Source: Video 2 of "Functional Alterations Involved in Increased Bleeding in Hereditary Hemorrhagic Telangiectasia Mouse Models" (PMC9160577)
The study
The authors use mice with one working copy of endoglin (Eng+/-) or Alk1 (Alk1+/-), the two genes most often affected in this bleeding disorder, and examine successive steps of hemostasis. Endoglin is made mainly by endothelial cells and can bind a platelet integrin.

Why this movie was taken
It is part of a microfluidic adhesion test. Channels were coated with a monolayer of mouse lung endothelial cells (not labelled). Washed human platelets stained with calcein (green) were perfused in and left without flow for 10 min with CXCL12, an integrin activator; flow at 2 dynes/cm2 was then applied for 2 min. Videos 1 and 2 are cited together for the Eng+/+ and Eng+/- comparison; from the order this one is probably Eng+/-, but the file has no genotype label. Single panel, fluorescence microscopy. The printed clock runs from 0:00:21 to 0:02:33, about 1 s per distinct frame. No scale is given.

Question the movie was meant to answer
How do platelets resting on this endothelial monolayer behave when flow is applied, and does endothelial endoglin level matter?

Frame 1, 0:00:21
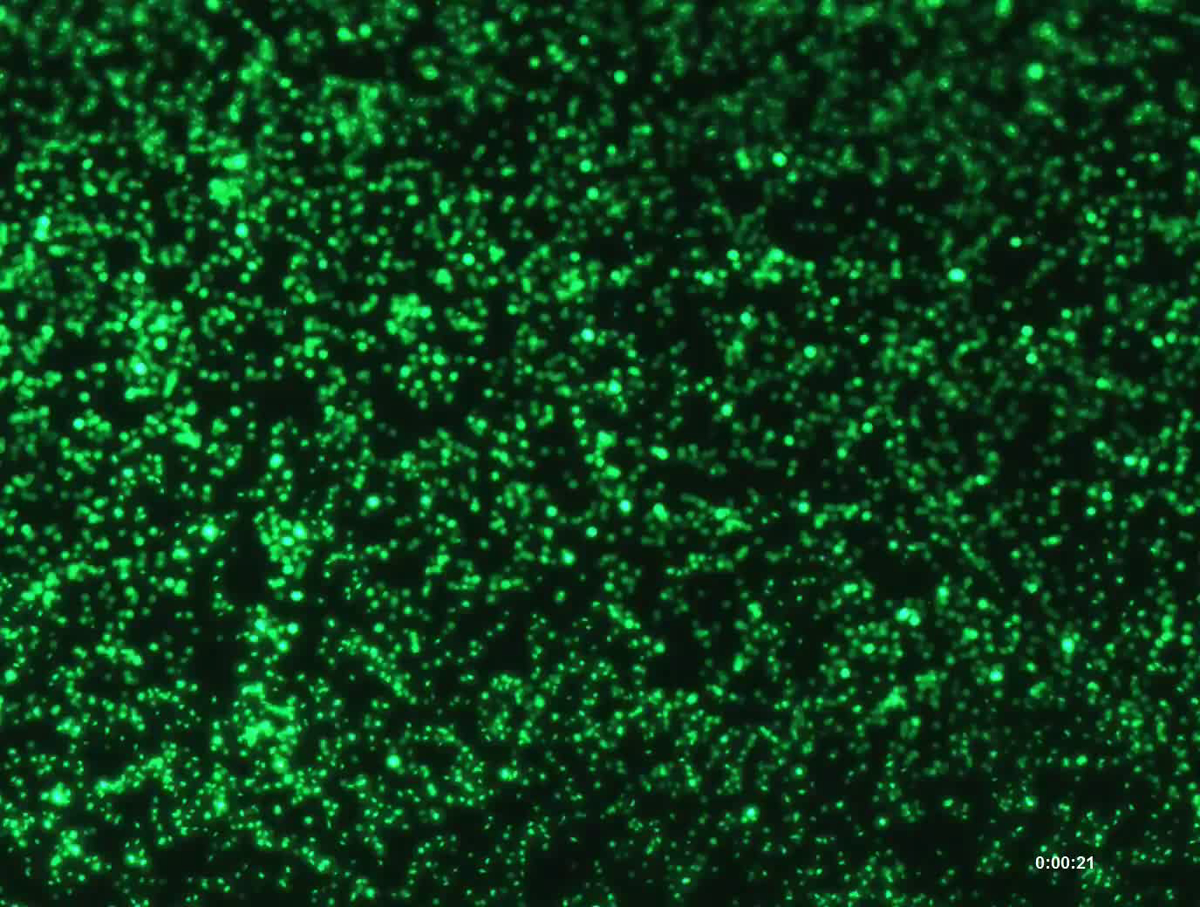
Platelets have settled in large numbers over a lung endothelial monolayer, and the experiment is about to ask which of them are actually held there. Calcein marks the cytosol of intact platelets but does not report activation; the endothelial cells are unlabelled and lie unseen beneath them. Healthy endothelium normally keeps platelets off, releasing nitric oxide and prostacyclin and degrading ADP. Here CXCL12, acting through platelet CXCR4, should shift integrins such as αIIbβ3 toward their high-affinity state, so they can bind endothelial partners, endoglin possibly among them. A shear of 2 dynes/cm2, low and roughly venous, then tests those bonds: platelets that are merely sedimented should roll or wash away, while bound ones should resist. If endoglin contributes, endothelium with half the gene dose should hold fewer.

At this moment the layer is dense: mostly single round platelets, with scattered clusters and bare patches between them. The clusters could be small aggregates, favourable sites on particular endothelial cells, or uneven settling. Sharpness varies across the field, so differences in apparent platelet size mostly reflect focus. No platelets are drawn into long streaks, but one still cannot show whether flow has begun, and presence here does not yet mean adhesion.

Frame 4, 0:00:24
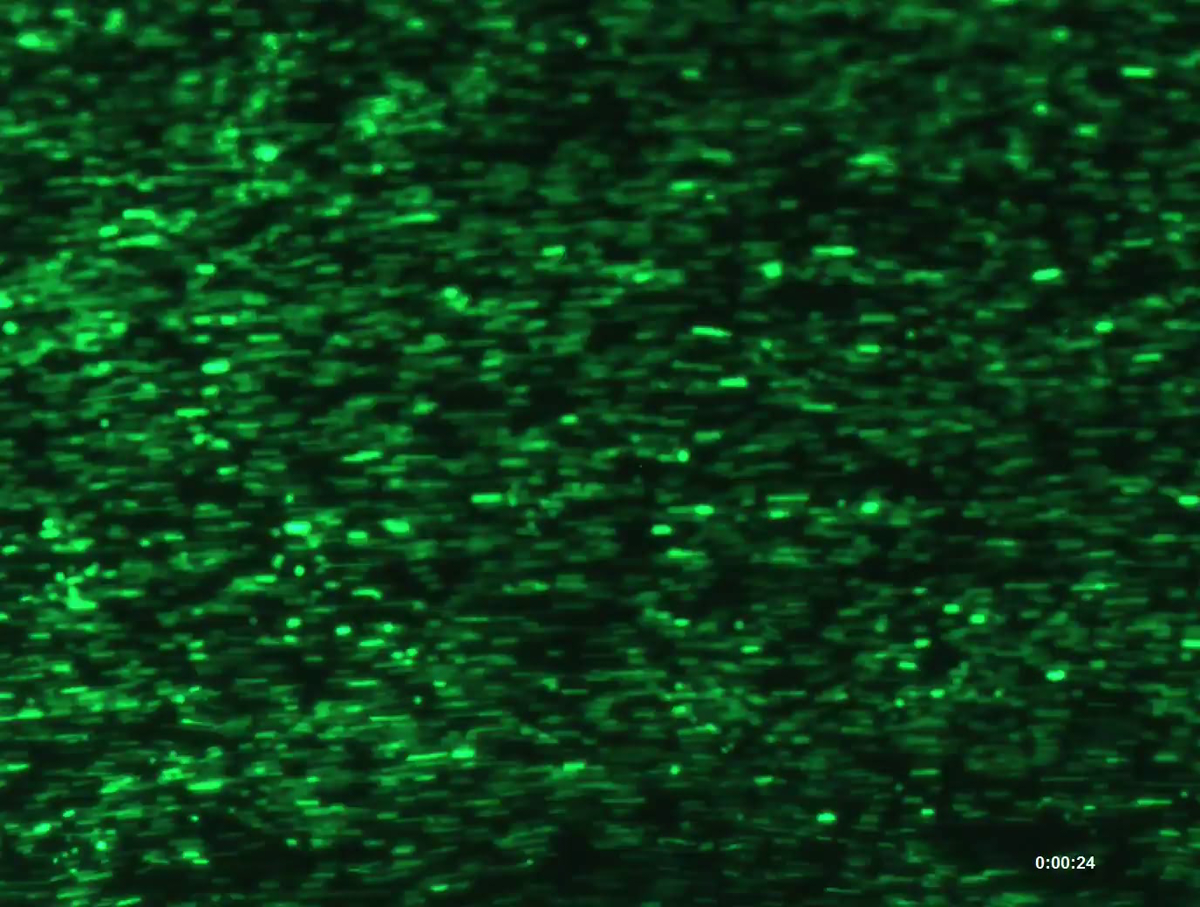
Flow has now reached the platelets, and most of them let go of the endothelium or were never firmly held by it. The layer lies still until 0:00:22, then by 0:00:23 it shifts by about a quarter of a platelet's width against the direction the stream will take, probably a brief backwash as flow starts. So slight a push moves nearly all of them, so they were mostly just resting. At least two platelets do not shift and keep their sites at 0:00:24, so they were probably held before full flow arrived.

By 0:00:24 nearly the whole population is drawn into parallel streaks as platelets move during the exposure. Because this happens within about one second across the field, entrainment of sedimented cells, or rupture of very weak contacts, is likelier than gradual failure of strong integrin bonds. For most platelets, then, 10 min with CXCL12 did not produce adhesion able to resist this shear.

Other compact platelets, some in small groups, may be tethered or only slower, and their positions must persist to show arrest. The streaks look dimmer because motion spreads the calcein signal, so this is not dye loss. One channel cannot attribute the weak holding to endoglin.

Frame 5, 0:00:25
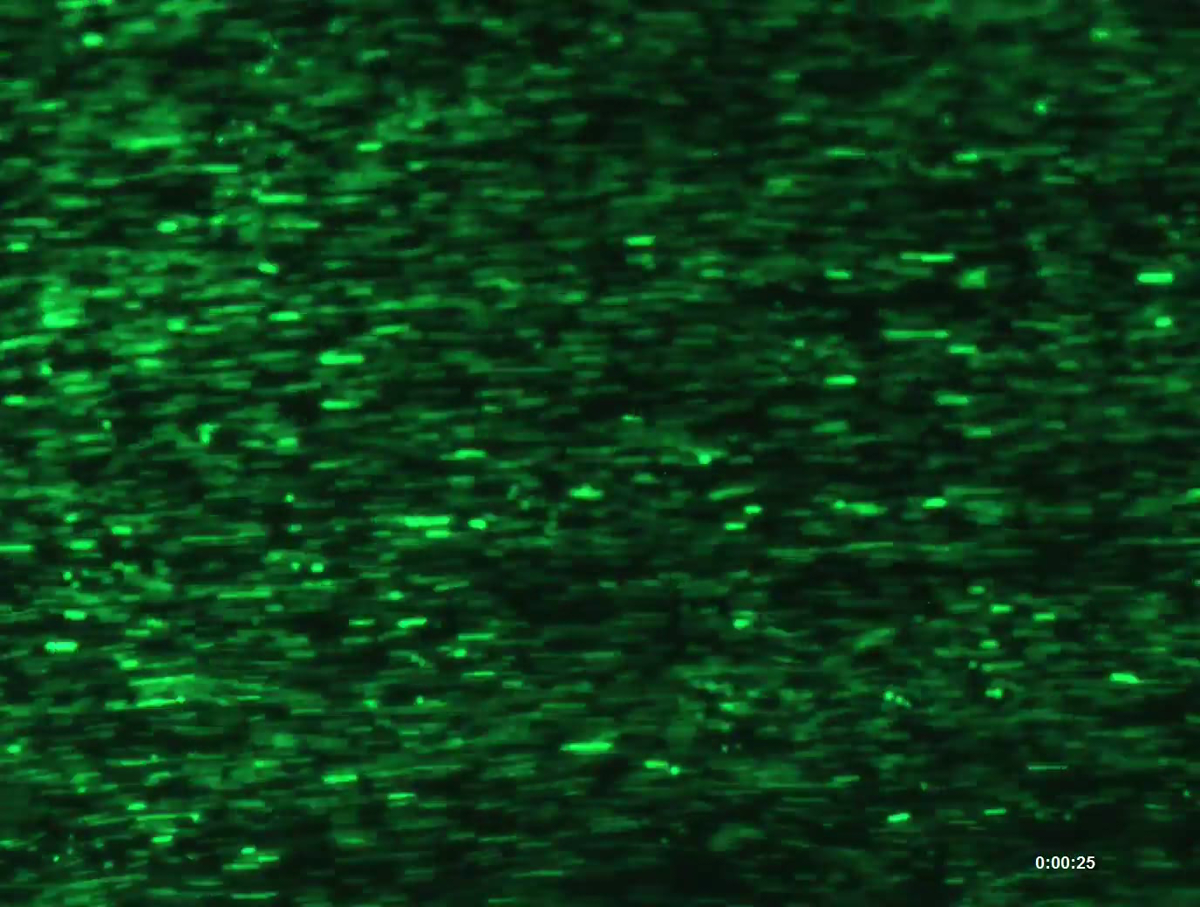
Most platelets are still being carried over the endothelium, and probably faster than a second ago, since their streaks are generally longer and fainter. The flow may still be building up, or the last weak contacts may have broken. Many of the compact platelets and small groups from 0:00:24 are no longer where they were, so these were slow movers rather than arrested cells. Several bright ones can be tentatively matched to new positions a similar distance along the flow, suggesting steady transport without long pauses.

A few small, sharp spots do keep their places amid the stream, including the two that had ignored the backwash. The others join them as candidates for real adhesion, perhaps platelets held by integrins on endothelial ligands, though calcein-bearing fragments stuck to the surface are also possible. For most of them one second of persistence shows only brief resistance to shear. Streaks of different lengths could reflect brief bonding or different heights above the endothelium, where fluid speeds differ.

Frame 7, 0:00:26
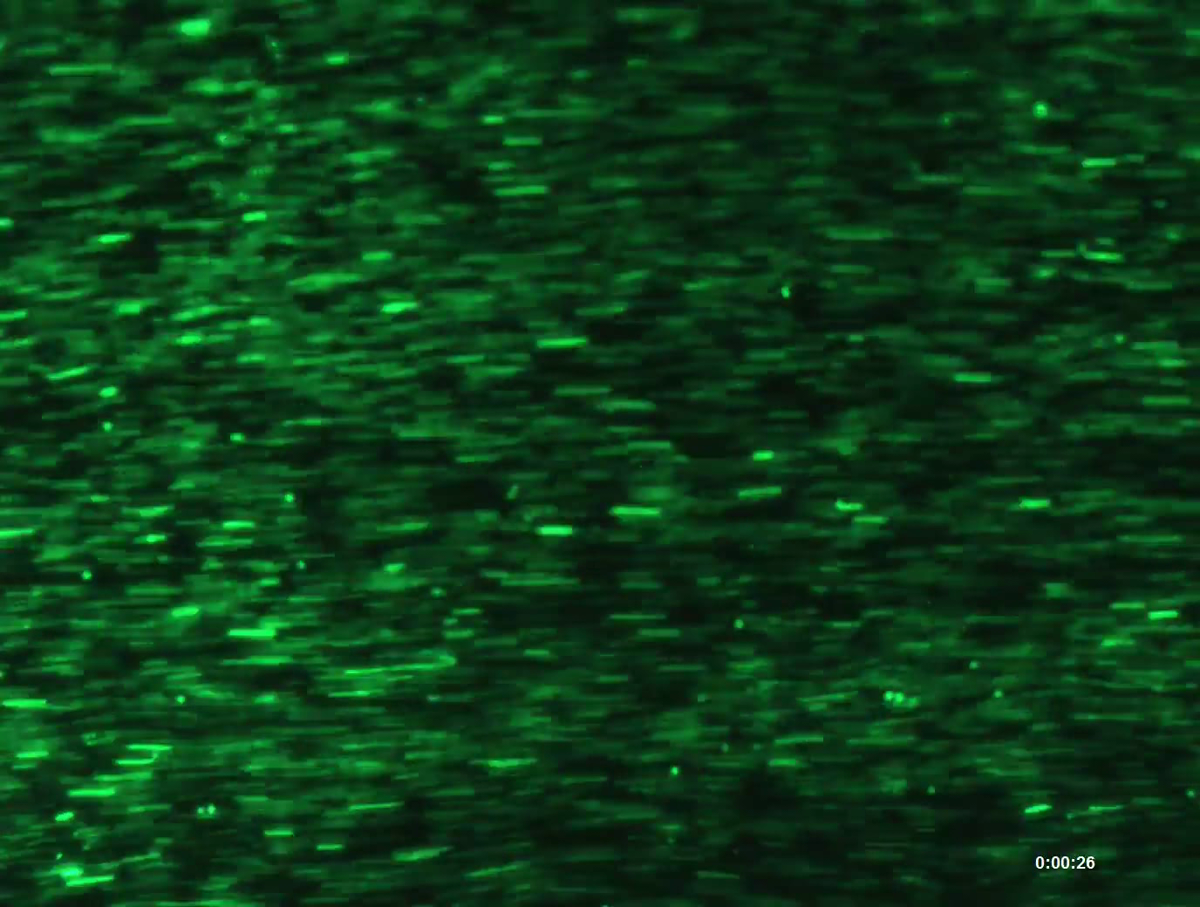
Shear is now separating the platelets into two classes: a large population that the endothelium does not hold, and a very small one that resists. Most platelets still stream past. Several bright ones, including neighbouring pairs, can be tentatively matched to positions a similar distance further along, which fits steady near-wall transport better than stop-and-go bonding. Some compact platelets and an irregular clump visible a second ago have disappeared from their sites, so brief resistance or clustering did not guarantee a hold.

A few small spots, and one tight group of three or four, have stayed in place since 0:00:25. They may be integrin-anchored platelets, with the group perhaps sharing a favourable patch of endothelium or bound to one another, although stuck fragments remain possible. Some compact spots are at new sites. They could be newly caught, slow-moving, or previously hidden by passing platelets. Such sparse holding suggests that CXCL12-driven adhesion is weak here, but not whether endoglin is the reason.

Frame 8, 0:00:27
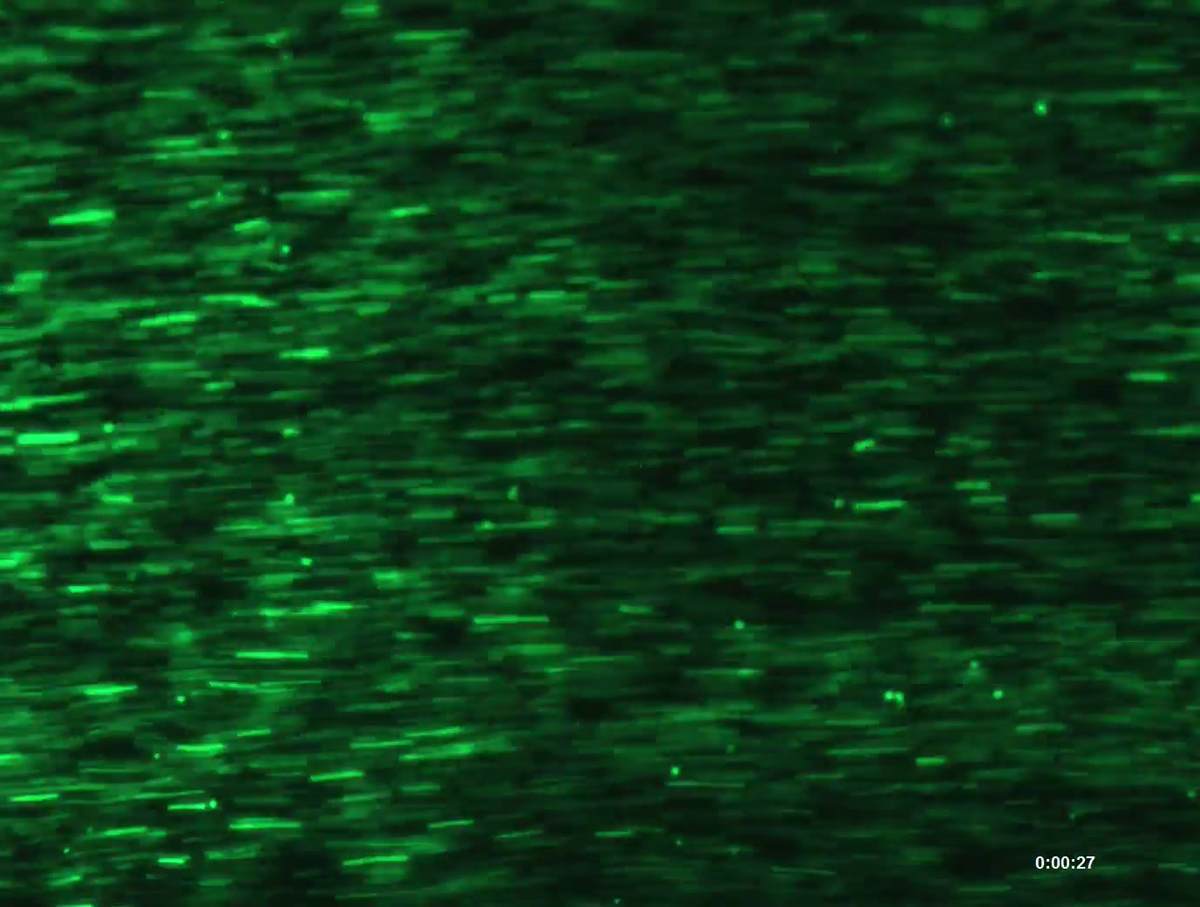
The endothelium's hold is being tested harder: the unbound platelets now draw longer streaks than a second ago, so they are probably moving faster as flow builds toward its set value. Drag on anything attached should be rising too.

Against that stream, roughly a dozen small compact spots have kept their positions, which strengthens the case for real arrest over slow drifting. Integrin bonds to endothelial ligands could hold them, though surface-stuck fragments still fit. Not all contacts survive: several compact spots from 0:00:26 have gone, and the tight group now shows only two or three bright members, so one may have torn away while its neighbours stayed. That would suggest separate anchors rather than a unit held by a single contact. One spot seems to lie slightly away from its earlier site, perhaps creeping on short-lived bonds, or replaced by another platelet. Any new compact spots need to persist before they count as capture.

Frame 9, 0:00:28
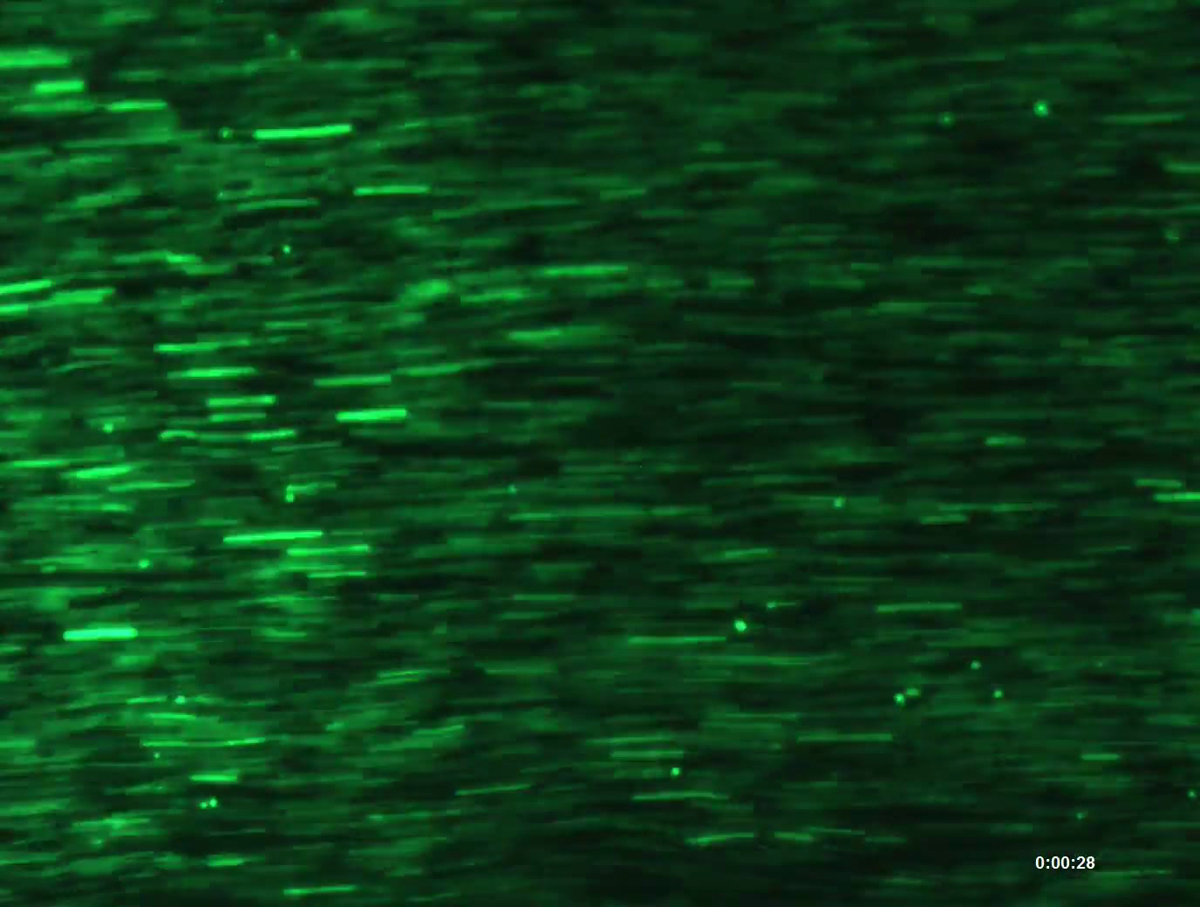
The endothelium's small retained population is mostly holding, even though the passing platelets draw somewhat longer streaks than a second ago, so flow is probably still accelerating and drag on attached cells rising. Well over a dozen compact spots keep their sites. That weakens the idea that they are merely slow movers, but not that some are stuck calcein-bearing fragments.

Selection continues at the margin, as a few compact spots from 0:00:27 are gone, having either broken weak contacts or never been attached. In the tight group, one bright member keeps its place, its neighbour on one side has gone, and a dimmer one lies on the other. This could be a short slip and re-tethering, or loss of one platelet and exposure of another.

A pair now stands where one spot was seen at the end of a streak; that streak may have hidden the second. Lasting capture from the stream is therefore not yet shown, and platelets still passing may come from upstream.

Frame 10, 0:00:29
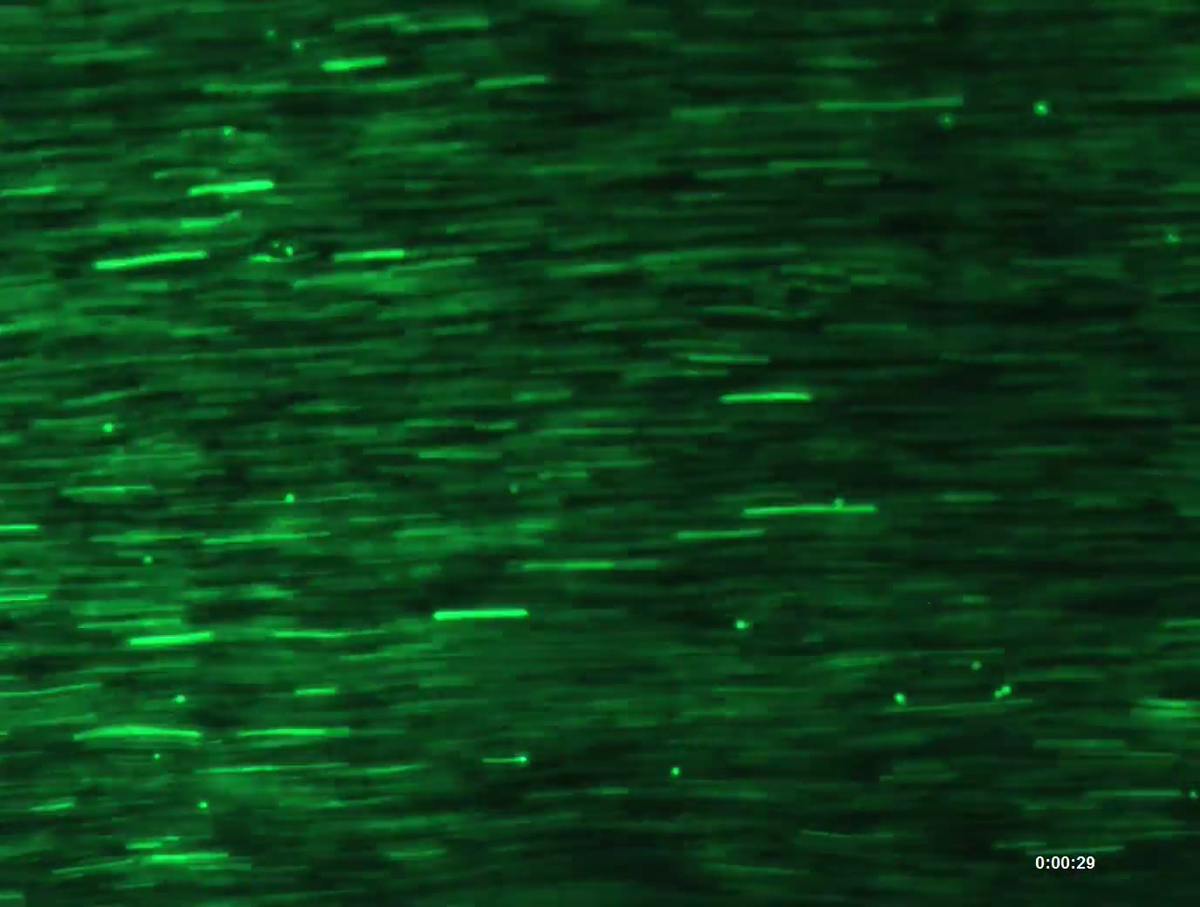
The endothelium keeps most of its small retained population for another second, while weaker contacts still turn over. About fifteen to twenty compact spots hold their sites even though passing platelets draw longer streaks again, so the flow is still building and the drag on attached platelets with it.

Losses are at the edges of small groups. The dim neighbour of the tight group's bright member is gone, and the pair noted a second ago is now a single spot. Those neighbours were probably loosely tethered or just passing, while the firmer ones have their own anchors.

One spot has shifted by about half its width while others nearby stayed put, which rules out stage movement and suggests creep on short-lived bonds, though replacement is possible. A new spot sits at the end of a short streak where nothing was held a second ago, and two resident spots have gained a close neighbour. These could be arrests beside already held platelets, but must persist. Fewer bright streaks remain, perhaps because loose platelets near the wall are being cleared.

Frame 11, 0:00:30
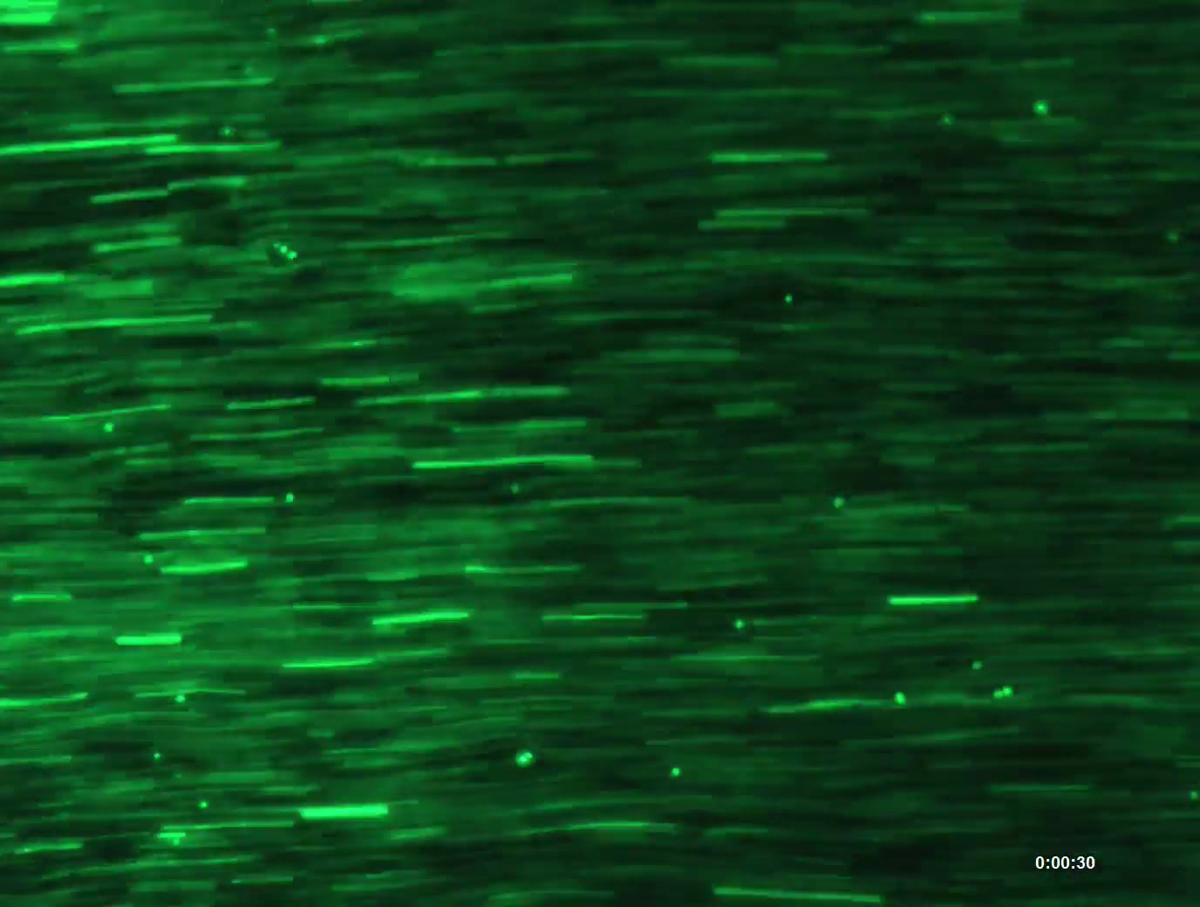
The endothelium's retained platelets are becoming a stable set: about twenty spots hold their sites for another second while everything else streams past. The longest streaks are about a third longer than at 0:00:29, so flow is still building and the surviving bonds are bearing a rising load.

The spot that had appeared at the end of a short streak has stayed and is now larger and brighter, the best evidence yet for capture from the stream. A second platelet may have joined it through platelet-platelet αIIbβ3 bridging, although a passing cell could be overlapping it. The downstream newcomer of the close pair also persists, whereas another spot has lost its apparent neighbour. A new isolated spot, away from the others, still has to prove itself.

The former tight group keeps one bright member, so its earlier losses stand. A different resident, which gained company a second ago, now shows three members in a loose line. Such additions are still few beside the thousands of platelets passing, so this monolayer recruits poorly.

